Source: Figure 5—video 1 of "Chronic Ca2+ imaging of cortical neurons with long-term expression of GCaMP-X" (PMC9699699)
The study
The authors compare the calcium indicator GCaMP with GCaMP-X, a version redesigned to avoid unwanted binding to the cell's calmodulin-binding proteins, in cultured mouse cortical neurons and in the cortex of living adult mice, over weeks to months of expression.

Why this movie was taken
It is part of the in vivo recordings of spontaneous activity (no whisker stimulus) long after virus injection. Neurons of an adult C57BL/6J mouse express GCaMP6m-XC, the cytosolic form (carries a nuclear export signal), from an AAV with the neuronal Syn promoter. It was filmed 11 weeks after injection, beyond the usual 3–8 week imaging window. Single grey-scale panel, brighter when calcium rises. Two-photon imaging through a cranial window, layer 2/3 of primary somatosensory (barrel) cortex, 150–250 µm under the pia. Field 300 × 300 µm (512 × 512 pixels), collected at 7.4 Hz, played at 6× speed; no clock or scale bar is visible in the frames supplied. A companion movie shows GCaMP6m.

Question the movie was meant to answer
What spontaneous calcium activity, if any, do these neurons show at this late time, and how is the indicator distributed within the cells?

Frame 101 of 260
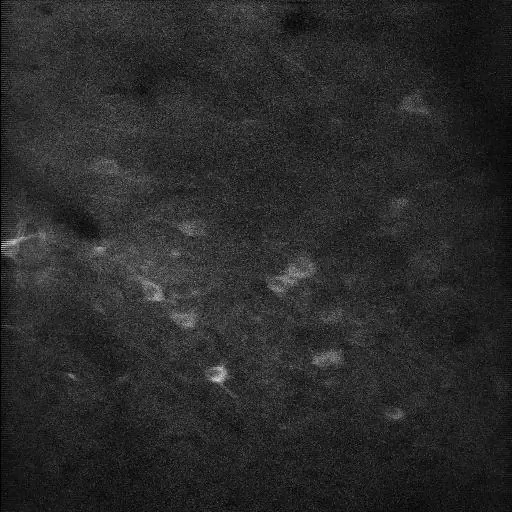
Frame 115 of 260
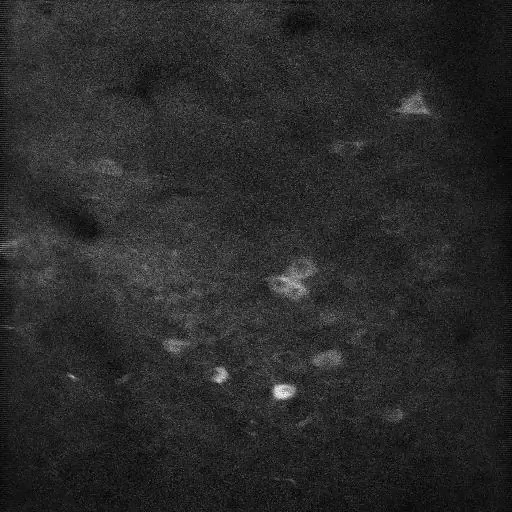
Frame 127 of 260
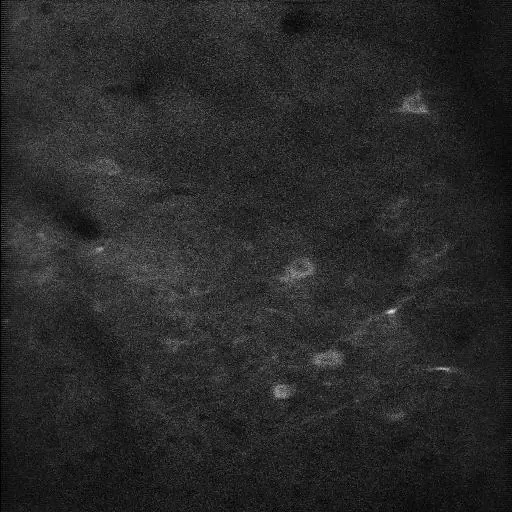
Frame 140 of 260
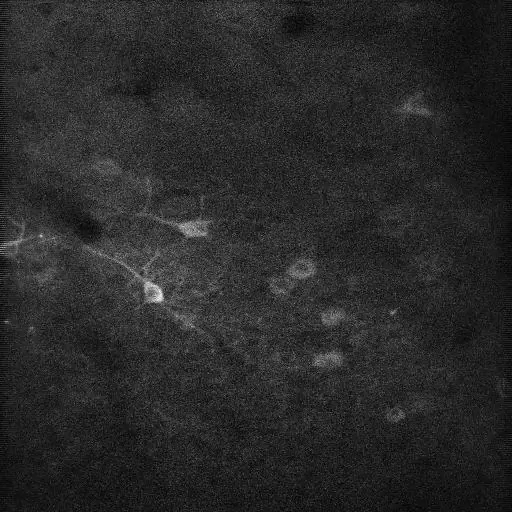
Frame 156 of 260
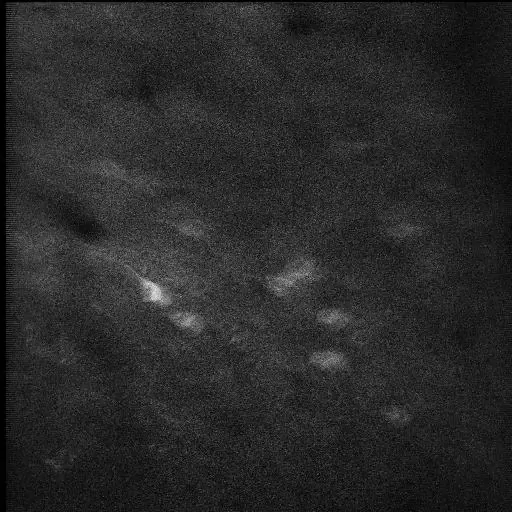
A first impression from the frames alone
A similar firing order occurs twice, ending each time in the compact cell. Seen: two waves about 12 s apart share an order. In wave 1 the small neuron and vessel-side group light at frame 101, the lower cluster cells and soma above the oval cell by 104-112, and the compact cell with the neuron below the neighbour at 115. In wave 2 the small neuron and vessel-side cells light at 193-194, the left lower cluster cell and soma above the oval cell by 200, and the compact cell with its partner at 208. The small-neuron-to-compact-cell lag is about 1.5-2 s at 7.4 Hz. The small neuron appears again at 254, and the movie ends before the next compact-cell burst would be due. Counterevidence: its weak event at 159 has no compact-cell burst after it, the edge neuron joins only wave 1, and the spindle cell near the triangular neuron is clear only in wave 1. Inference: a loosely replayed assembly sequence, perhaps one that needs a strong small-neuron burst. Two repeats could be chance.

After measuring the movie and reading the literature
Two brain-cell waves share a loose timing
In a 35-second mouse cortex movie, 6 or 7 of 19 other cells fired at roughly the same delay (within 0.4 seconds) after a small neuron's two strong bursts, more than shuffled timing usually gives, but several cells changed order, the match is lost at finer timing, and two repeats cannot show why.

The first reader saw two waves of firing in layer 2/3 neurons that share an order and end in a compact cell. A strict order is not there. Among cells active in both waves, ranks do not agree (rho 0.28 or -0.30 by window), and whole-pattern similarity falls to chance without the small and compact cells. The left lower-cluster cell leads the small neuron by 10 frames in the first wave and follows it by 5 in the second. The right lower-cluster cell shifts, and the edge and spindle cells are missing from the second wave.

A looser claim does better than I first thought. The small neuron bursts strongly at frames 101 and 193, and the compact cell follows after 12 and 14 frames, or 1.6 and 1.9 s (seen). Within 3 frames (0.4 s), 7 of 19 other cells keep their delay, or 6 of 19 with a second way of timing onsets. Some fire close to the small neuron's burst; others, with the compact cell, 1.5-2.4 s later. Shuffling each cell in time gives about 1.5 matches, and exchanging cell labels while keeping all event times gives about 2.6. This pair of windows is the best in the movie, and allowing for that choice leaves P at 0.03 or less with 100 shuffles per test. Removing the compact cell and its partner still leaves 5 of 17.

The match is fragile. At 2 frames it drops to 2 or 3 of 19 and is ordinary. There are only two repeats, cells and waves were chosen after viewing, and cells with several onsets get several chances. One small-to-compact pair alone proves little: shuffled movies hold an equally consistent pair in 68-95% of cases. I put a real loose recurrence at about 55% and chance at about 40%.

Its cause is untested. All 4 small-neuron onsets fall near brain displacements of at least 2 pixels (P = 0.046, uncorrected, weaker at other thresholds), while the compact cell's do not. Movement or arousal could therefore bring the early cells on together; no behaviour was supplied. The idea that a strong small-neuron burst is required rests on two strong and one weak event, and the burst at 252 comes too late to score.

The paper treats these neurons cell by cell and shows no firing order. Spontaneous sequences in mouse layer 2/3 are already known (PMC8376248). What is left is a short, tentative barrel-cortex example.

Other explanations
1. Chance alignment (about 40%). For: two repeats; tolerance-dependent; single pairs as consistent as small-compact occur in 68-95% of shuffled movies, although that pair alone has P = 0.008-0.02; rank and template tests negative. Against: selection-corrected count above; number of matched pairs above shuffles at some settings (P = 0.026-0.16; 0.053; 18 v 9 pairs with de-duplicated ROIs, P = 0.005 and 0.048).

2. As a cause of the recurrence, movement or arousal (about half of the 55%). For: 4 of 4 small-neuron onsets are near displacement of 2 px or more (expected 0.39, P = 0.046). Against: P = 0.19 at 1 px and 0.07 at 3 px; strong events alone 2 of 2, P = 0.18; compact onsets 1 of 2, P = 0.60; uncorrected for about 20 cells. No behavioural record was supplied.

3. A gated assembly driven by the small neuron (perhaps 12%). For: no compact burst after the weak event. Against: rests on two strong and one weak burst; neuron below the neighbour fires at 24, 57, 142 and 182 without the compact cell. Needs stimulation or longer recording; cannot be run here.

4. Motion or focus artefact (about 5%). For: frames 155-156 and 253-260 are displaced, 156 is blurred. Against: at 101, 113, 193 and 207 static cells do not jump, dendrites light and decays last seconds.

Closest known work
Nearest opened: PMC8376248, layer 2/3 ensembles in awake mouse visual cortex, with shuffles, locomotion and seqNMF sequences in spontaneous activity using windows of about 1 s. Same: spontaneous sequences in layer 2/3. Differs: visual cortex and far longer data. Left as new: one barrel-cortex example with two repeats over about 2 s.

PMC11136495 (opened): spontaneous movement and arousal coordinate cortical neurons; bears on rival 2.

PMC3689151 (opened): sequences above chance in hippocampal slice cultures at millisecond precision; cites studies doubting repeats; source of the label-exchange control idea. Differs in tissue and timescale.

PMC2599887 (title and abstract only): significance of repeated intracellular patterns. PMC1765463 (sequential structure of neocortical spontaneous activity, cited): could not be opened.

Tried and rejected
My earlier verdict that chance was the clear best explanation: overturned by the cell-count test. Drift and repeated frames: none found. Saturation: raw maximum is 255, which can clip peaks but not move onsets. Compact burst already decaying at frame 1 with the small neuron at baseline: uninformative. Movement P = 0.015 counted a re-rise at 110 after a displacement; dropped for the four-event P = 0.046. First automatic-ROI pair count (42 v 23) split cells; replaced by de-duplicated ROIs. GCaMP6m event counts: noise.

